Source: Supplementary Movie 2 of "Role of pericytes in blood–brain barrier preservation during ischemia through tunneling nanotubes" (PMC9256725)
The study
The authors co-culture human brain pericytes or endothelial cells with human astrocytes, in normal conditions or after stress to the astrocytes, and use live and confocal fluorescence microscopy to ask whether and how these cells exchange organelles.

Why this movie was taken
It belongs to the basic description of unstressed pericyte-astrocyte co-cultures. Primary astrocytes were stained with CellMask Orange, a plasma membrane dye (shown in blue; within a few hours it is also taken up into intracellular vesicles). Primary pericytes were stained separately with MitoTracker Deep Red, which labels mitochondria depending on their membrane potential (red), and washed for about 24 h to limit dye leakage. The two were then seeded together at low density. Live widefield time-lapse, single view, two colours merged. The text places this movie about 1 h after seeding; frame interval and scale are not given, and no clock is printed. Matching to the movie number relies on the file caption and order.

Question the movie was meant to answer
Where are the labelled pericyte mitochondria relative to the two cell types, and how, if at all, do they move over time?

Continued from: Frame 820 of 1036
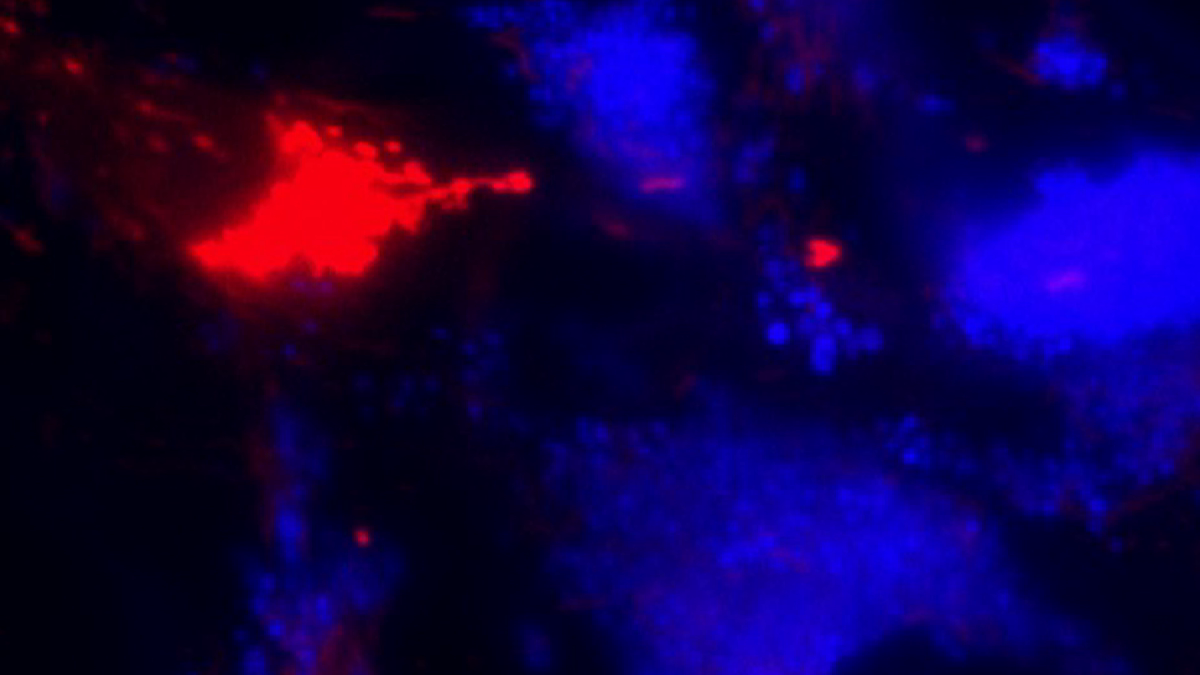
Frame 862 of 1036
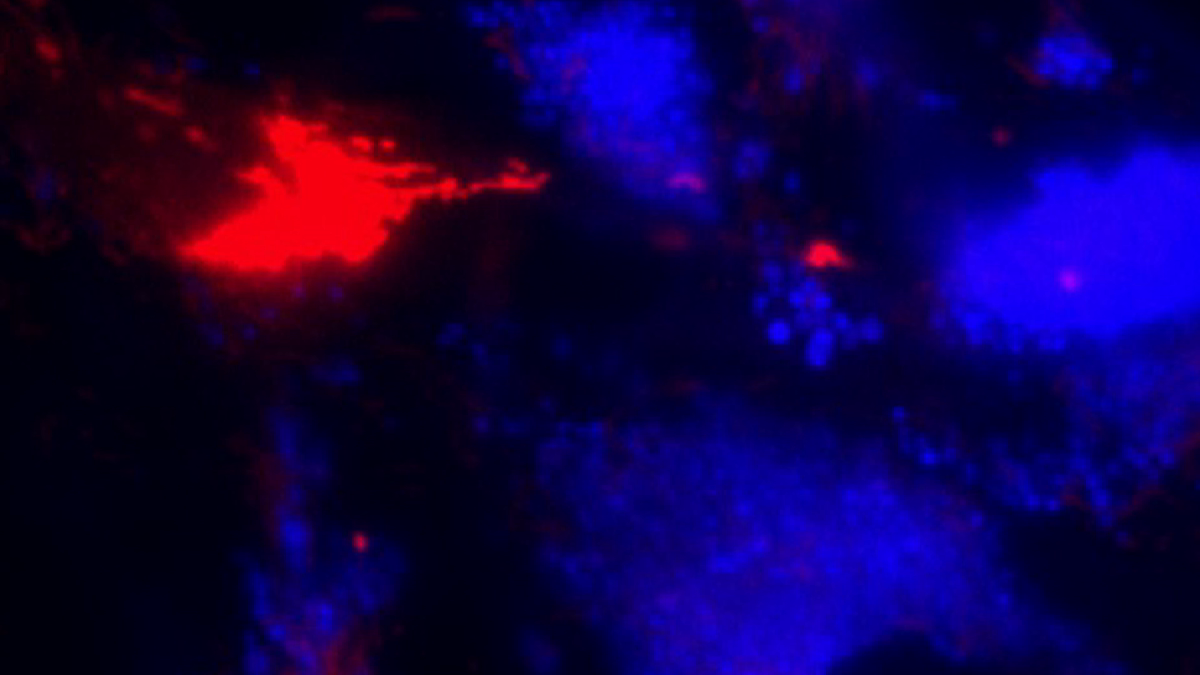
The pericyte's mitochondrial track reverses its recent retreat, mainly by changing shape. The bulbous tip barely moves at first, then rapidly unfolds into a thin, straight thread with a short side spur, reaching farther toward the nearer astrocyte before withdrawing slightly. A coiled or clumped mitochondrion being pulled out along a microtubule, probably by kinesin, would fit. Near the end, a bead at the tip parts from the thread for a moment and is back in line by the next frames, so the tip is pulled hard enough to separate but nothing is lastingly released, and it never reaches the astrocyte. On its nuclear side, the reserve opens a cleft beside a small projection.

The rod over the nearer astrocyte drifts slowly outward and bends, and the faint streak beside that cell moves the same way but more than twice as far. Separate transport in an unseen process is plausible; so is movement of another cell carrying the streak.

The mitochondrion over the far astrocyte becomes a compact dot, briefly lengthens, then rounds again almost in place. Rounding or tipping end-on would both explain this. Its host, and therefore transfer, remains unresolved.

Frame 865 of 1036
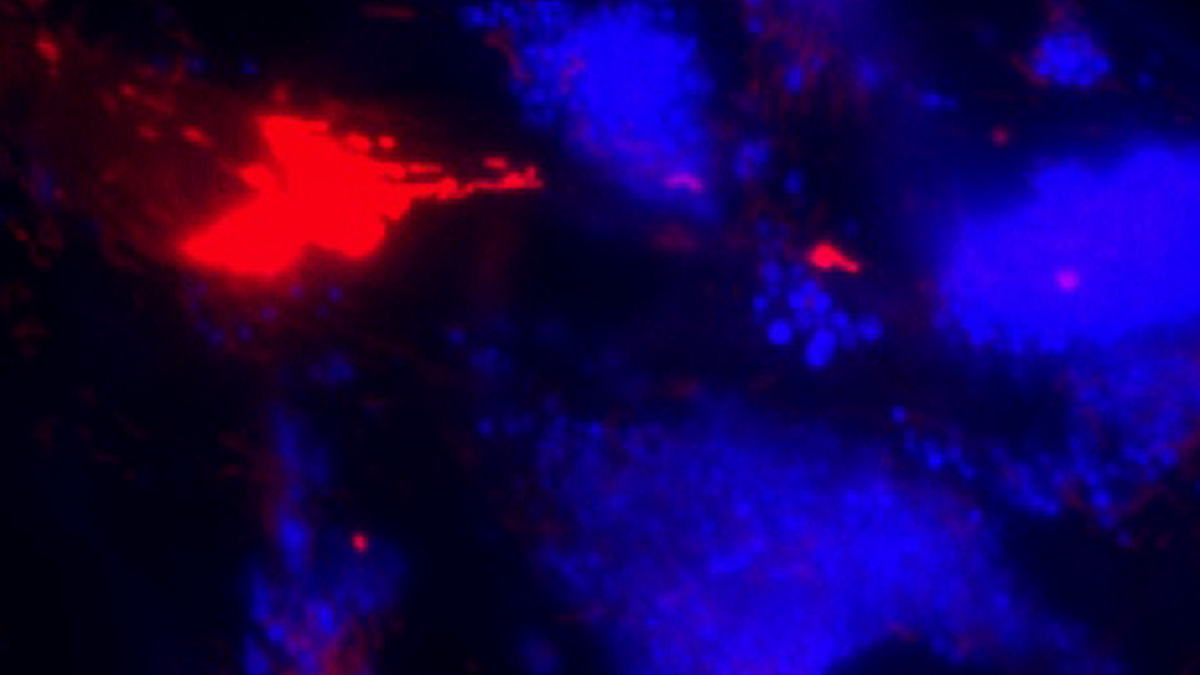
The pericyte keeps its mitochondrial track extended but makes small local adjustments. The side spur, now free of the thread, slips back toward the cell body and lies as a short piece beside it, while the thread's tip withdraws only slightly. That difference suggests the spur is a separate mitochondrion moving inward, perhaps on dynein, although a loosely attached branch folding back would look similar.

The perinuclear reserve deepens a notch in its margin facing away from the nuclear side. Its broader outline elsewhere comes with a sudden brightening of both dyes across the whole field, so it does not show the reserve expanding. On the nuclear side, a long rod gives way to fainter, shorter pieces even though the field is no dimmer; organelles tilting, moving out of focus or dividing would each fit, and fission is not resolved.

The clump beside the astrocyte vesicles lengthens a short tail pointing away from the pericyte while its body stays nearly in place, so it is reshaping more than travelling. The mitochondria over the two astrocytes hold position, and no transfer is visible.

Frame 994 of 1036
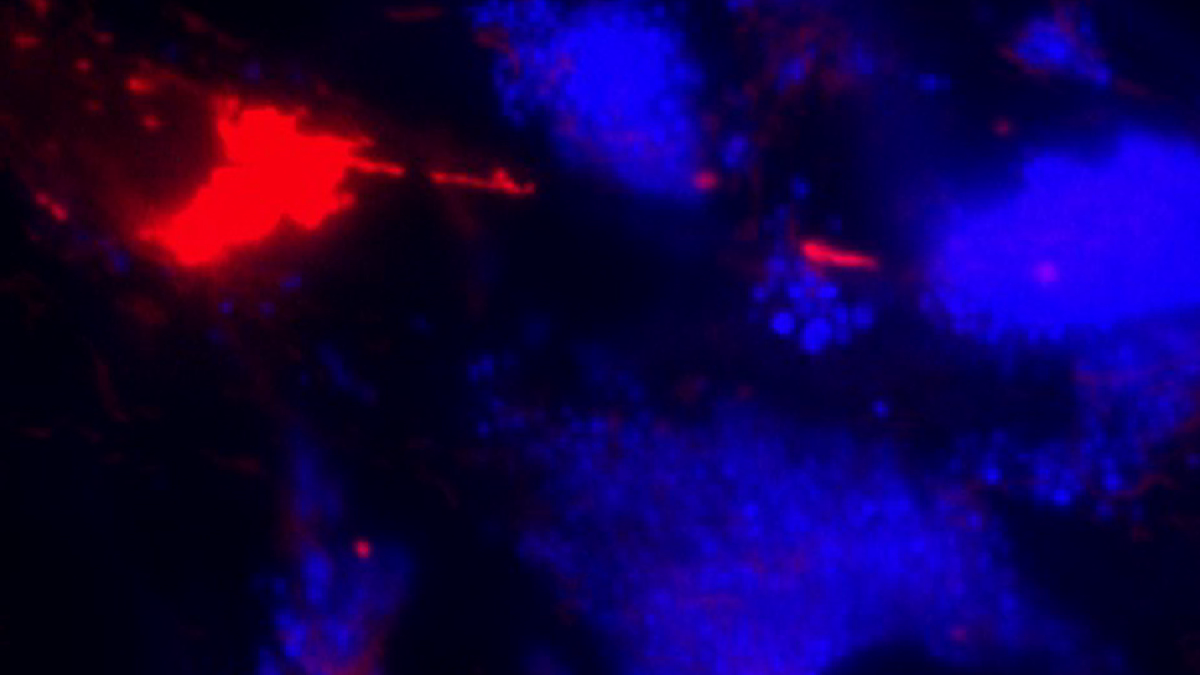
The pericyte stretches and then breaks its mitochondrial track while its perinuclear reserve shifts away from the outer end. The side pieces first disappear beside the thread or merge into its line, leaving one smooth strand. This thins, then parts midway, and the gap widens. The outer tip stays nearly in place while the reserve recedes, so tension between an anchored segment and a moving reserve probably contributes; in other cells, pulling on mitochondria recruits the fission machinery [PMC5679753, PMC10998583], but fission is not resolved here. The detached segment does not advance, so this is separation within the pericyte's apparent process, not delivery.

The clump beside the astrocyte vesicles first rounds, then unfolds into a long rod, extending mostly away from the pericyte. The faint streak keeps moving outward until it is lost among those vesicles; its source is still unknown, and leaked dye cannot be excluded.

The mitochondrion over the nearer astrocyte compacts and moves slightly outward as that cell's edge draws back, ending at its rim; this opposed motion weakens an interior location. The dot over the far astrocyte moves toward the pericyte while that cell's edge is still almost stationary, then stops as the edge begins to advance. It therefore does not simply ride with the edge, and internalisation is no better supported than movement in an overlapping process.

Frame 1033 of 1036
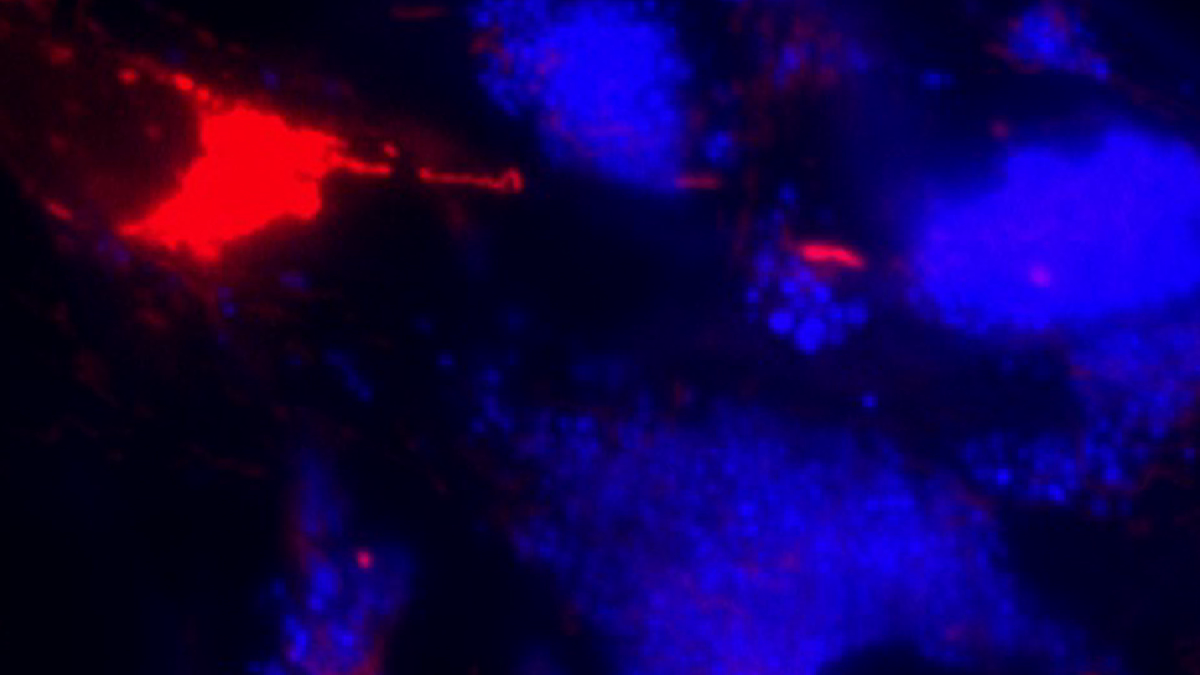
The pericyte keeps its mitochondrial track broken, but its perinuclear reserve begins sending material out at both ends. The gap holds nearly the same width, and the detached outer segment, whose tip repeatedly curls and straightens before ending hooked, makes no outward progress, so the earlier separation has become a stable pause. Beside the inner stump, a short spur first lengthens from the reserve; a small mitochondrion then appears just beyond it and moves away toward the gap. Fission followed by motor-driven transport would fit, although a thin connection could be hidden. On the opposite side, a projection leaves the reserve late and becomes a beaded line along the nuclear margin, probably through the same redistribution within the cell.

The mitochondrion at the nearer astrocyte's edge lengthens from a dot into a dimmer rod that now lies mostly beyond the rim, because that cell's edge has drawn back farther. Unfolding or tilting fits; residence inside the astrocyte does not. The dot over the far astrocyte moves little while that cell's edge spreads on past it, and the long rod beside the vesicles only bends slightly. Transfer remains undemonstrated.

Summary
In pericytes, mitochondria form a perinuclear reserve and are probably carried along processes by microtubule motors. The membrane is unlabelled, so the process seen here is inferred from its mitochondria. No clock is given, so times are frame numbers.

At frame 1, a beaded track runs from the reserve far among the astrocytes. It becomes more continuous by 259, then loses its outer part for good near 275. The shorter inner track breaks by 388, rejoins by 517, breaks again before 646, rejoins by 703, thins, briefly re-extends near 841-862, and is broken from about 937 to 1033. Its tip changes little after about 700, while the reserve, with the dark area probably marking the nucleus, shifts steadily away, by about a sixth of the field width overall. The cell body is therefore probably moving or contracting, with local transport superimposed.

The track's tip twice releases a mitochondrion outward, near 155 and near 553. The first ends over the far astrocyte, the second at the rim of the nearer astrocyte. The lost outer part remains as a clump beside astrocyte vesicles and unfolds into a rod. Whole-field brightness changes abruptly in both dyes at 703-705, 819-821 and 861-863; these steps are not biological.

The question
Partly answered. Most labelled mitochondria lie in the pericyte's perinuclear reserve and its apparent process throughout. They move locally in both directions, bunch, stretch, separate and rejoin, but the bulk shows no net advance toward astrocytes. A few lie beside or over astrocytes, and two of these can be followed back to the pericyte's track, so they are probably true pericyte mitochondria and not leaked dye. Neither is shown to enter an astrocyte. The far astrocyte's edge spreads past a nearly stationary mitochondrion between about 360 and 700, but later the two do not move in step. The nearer astrocyte withdraws and leaves its mitochondrion mostly beyond the rim at 1033, which argues against an interior location. Depth and a pericyte membrane label are missing. Fainter signal, including a dim streak that moves outward between about 750 and 950, could still be dye, which can pass between cells without mitochondria [PMC13030966, PMC10917768].

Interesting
First, the clump beside the vesicles stays behind from 388 to 1033 while the reserve recedes. The pericyte may leave mitochondria in a trailing process; in other migrating cells, damaged mitochondria are left behind in migrasomes, by mitocytosis [PMC9023195]. Separation is clear; the mechanism is speculative. A pericyte membrane label plus tetraspanin-4 would test it.

Second, astrocytes may come to cover mitochondria by spreading over them. The far astrocyte does so, and a round dot near the lower astrocyte strand wanders only locally while vesicles come to surround it by 1033. Overlap is clear, uptake uncertain; the dot could be debris. Confocal stacks, genetically tagged mitochondria and actin or phagocytosis inhibitors would distinguish these.

Third, the track repeatedly parts and reconnects, finally breaking after thinning as the reserve moves away. In other cells, mechanical strain triggers mitochondrial fission [PMC5679753]. Here there is good confidence in the cycles, low in the mechanism. Photoactivatable matrix GFP, Drp1 imaging and myosin inhibition would test this.

